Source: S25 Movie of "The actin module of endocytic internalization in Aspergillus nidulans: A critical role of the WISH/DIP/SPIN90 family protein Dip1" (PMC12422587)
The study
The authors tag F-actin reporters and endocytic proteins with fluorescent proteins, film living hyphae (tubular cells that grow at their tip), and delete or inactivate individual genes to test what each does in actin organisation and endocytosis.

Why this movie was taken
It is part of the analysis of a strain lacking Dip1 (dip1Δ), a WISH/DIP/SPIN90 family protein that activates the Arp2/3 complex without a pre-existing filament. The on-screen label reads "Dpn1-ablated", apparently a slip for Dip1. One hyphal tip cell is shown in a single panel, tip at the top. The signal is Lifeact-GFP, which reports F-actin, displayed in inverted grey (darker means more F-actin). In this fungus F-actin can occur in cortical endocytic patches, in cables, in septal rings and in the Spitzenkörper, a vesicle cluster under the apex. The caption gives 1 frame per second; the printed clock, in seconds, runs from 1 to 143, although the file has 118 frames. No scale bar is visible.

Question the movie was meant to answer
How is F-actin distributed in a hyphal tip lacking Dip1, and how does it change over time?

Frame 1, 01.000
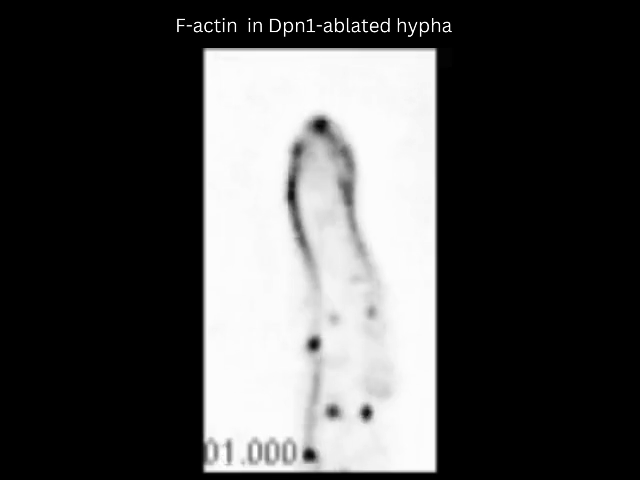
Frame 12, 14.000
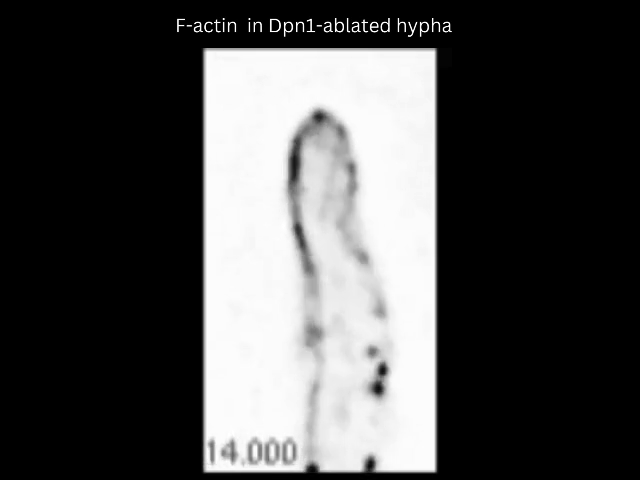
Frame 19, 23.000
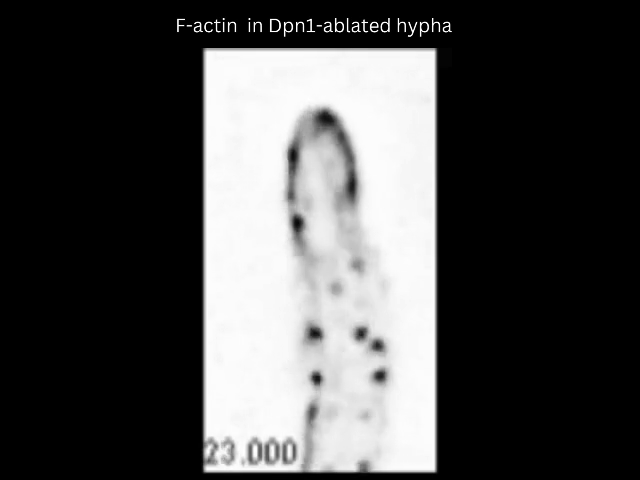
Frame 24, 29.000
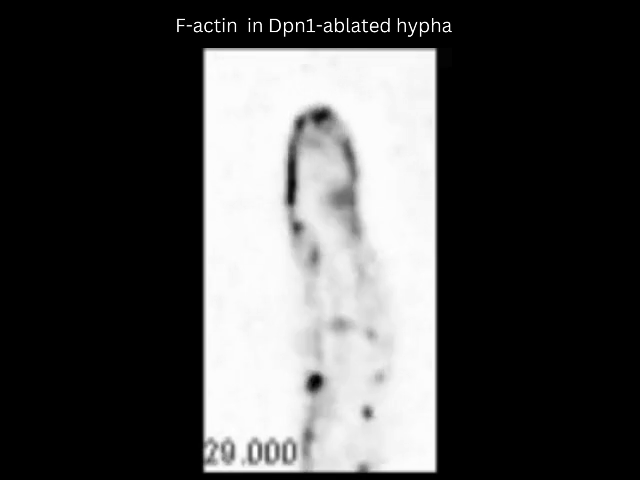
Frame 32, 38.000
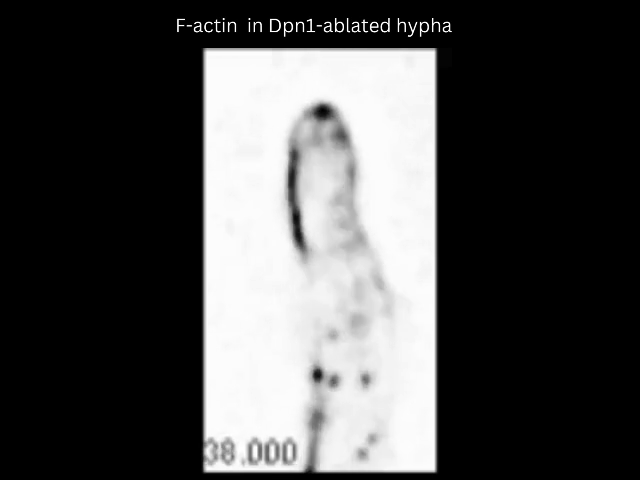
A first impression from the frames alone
Compact foci are mostly kept out of the subapical zone, which holds long linings instead of a collar. In the frames, strong round foci sit mostly well behind the tip. The zone where a collar of endocytic patches would be expected is usually occupied by smooth or beaded linings that reach the apex, with only brief spots (90-97 s, 142-143 s). When the linings are nearly gone (126-138 s), compact patches still do not fill the zone, so the linings are probably not simply hiding or outcompeting a normal collar. Inference: without Dip1, either patch initiation is displaced rearward to where primer filaments or coat sites are usable, or the collar is stretched into unresolved patches. Loss of position, rather than loss of patches, would be a different phenotype from the fewer-but-larger patches reported in fission yeast.

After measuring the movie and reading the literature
Actin patches kept from fungal tip without Dip1
In one filmed fungal hypha lacking Dip1, the actin spots that mark endocytosis sit mostly well behind the tip while actin cables fill the tip zone, as the source paper reports; why the spots stay away is untested.

In Aspergillus hyphae, endocytic actin patches normally crowd into a collar just behind the growing tip. The reader noted that in this Dip1-lacking hypha compact foci lie farther back, while long linings occupy the collar zone.

What was not tested comes first. No movie of this mutant with its cables removed was available, and no coat marker in it was found, so the cause of the pattern is open.

The pattern itself is there, in one hypha. The first two widths hold 0.20 compact foci per frame (20 of 118 frames), against 2.64 in the next two (114 of 118). The gap narrows from 13-fold to 3.6-fold at the lowest threshold, so patches are mostly, not wholly, kept out. The same detector finds 4.06 per frame in a comparable zone of S12, which should contain Dip1 (119 of 119 frames). Pasted patches show that linings hide about 41% of on-wall patches early, 57% of dimmer ones, and almost none in the gap. Contrast appears to be rescaled frame by frame; after correction the linings still fall to roughly 35-40% of their early level. Wall kymographs show that they are flowing cables.

All of this is in the paper: the collar was absent, and patches seemed excluded from the cable region (Fig 15F-I).

The reader argued that, because patches do not refill the zone when linings fade, cables are not outcompeting a collar. That test is weak: the gap lasts about 12 s and a mutant patch persists 23 s. The paper's double mutant points the other way. In Fig 16D, 1 of 1 dip1-delta sepA1 hypha at 28 C has a nearly empty tip, and 3 of 3 at 37 C, without cables, have patches at the tip. Dip1 is therefore not strictly needed to make patches there. Yet lining strength did not predict zone foci in S25 or S26, and formin loss also removes the Spitzenkoerper.

In S26 the zone is clean in the first minute and later fills, but at the strictest threshold a deficit remains, and that tip is almost not growing.

My best guess, about 45%, is weak seeding that loses to cables or the Spitzenkoerper; the authors' tip-inefficient seeding and displaced sites stay open. Neurospora offers a precedent, with patches entering the apex when the Spitzenkoerper vanishes (PMC3365027). The observation is real and published; what is left is a modest, testable re-reading of pictured cells.

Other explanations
1. Dip1-independent seeding cannot work efficiently near the tip, the authors' suggestion (about 25%). For: S25, Fig 15F-H, no refill in the gap, strict-threshold deficit in S26. Against: tip patches in 3 of 3 dip1-delta sepA1 hyphae at 37 C, and S26 at the looser threshold.
2. Coat sites are displaced, or tip state and growth set the position (about 25%). For: S26 foci invade a tip that advances only about 6 px in 10 min, while the S25 tip, still excluding patches, advances about 37 px in 142 s. Untested: no coat marker in dip1-delta.
3. Linings are a stretched, unresolved collar (about 3%). Against: tilted kymograph lines, tropomyosin-GFP cables in dip1-delta (Fig 15J).
4. Display or masking artefact (about 2%). Against: pasted-spot recovery and clock normalisation. Off-plane patches could be missed, but Fig 15G sections show a similar rearward bias.

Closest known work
PMC12422587 (source, opened): same finding, strain and movie. Left over: a re-reading of Fig 16D and the S26 time course, not found in the passages read.
PMC3365027 (opened), nearest other: in Neurospora, coronin patches leave the apex free, and move to the apex when the Spitzenkoerper disappears or actin drugs disrupt cables. Same principle; different organism, Dip1 not studied.
PMC7707826 (opened): fission yeast dip1-delta starts fewer patches with more Fim1 each; excess actin in patches is argued not to explain it. No tip exclusion in the passages read.
PMC9168731 (opened): Dip1 mutants; patch density and initiation track Arp2/3 activation. No position result in the passages read.
PMC12387980 and PMC13715591 (abstracts only): Neurospora cap-to-collar change; budding yeast Ldb17 as actin on-switch.

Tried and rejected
First tip detection failed (pinned to row 0); its profiles are not used. Dimming of linings at 126-138 s: partly display scaling, partly real. Masking of a normal collar: rejected by pasted spots. Negative link between linings and zone foci: looked for in S25 and S26, not found. Breakdown of exclusion in S26: seen at two thresholds, much weaker at the strictest. No repeated frames seen in S25. S5 and S29 judged by eye.

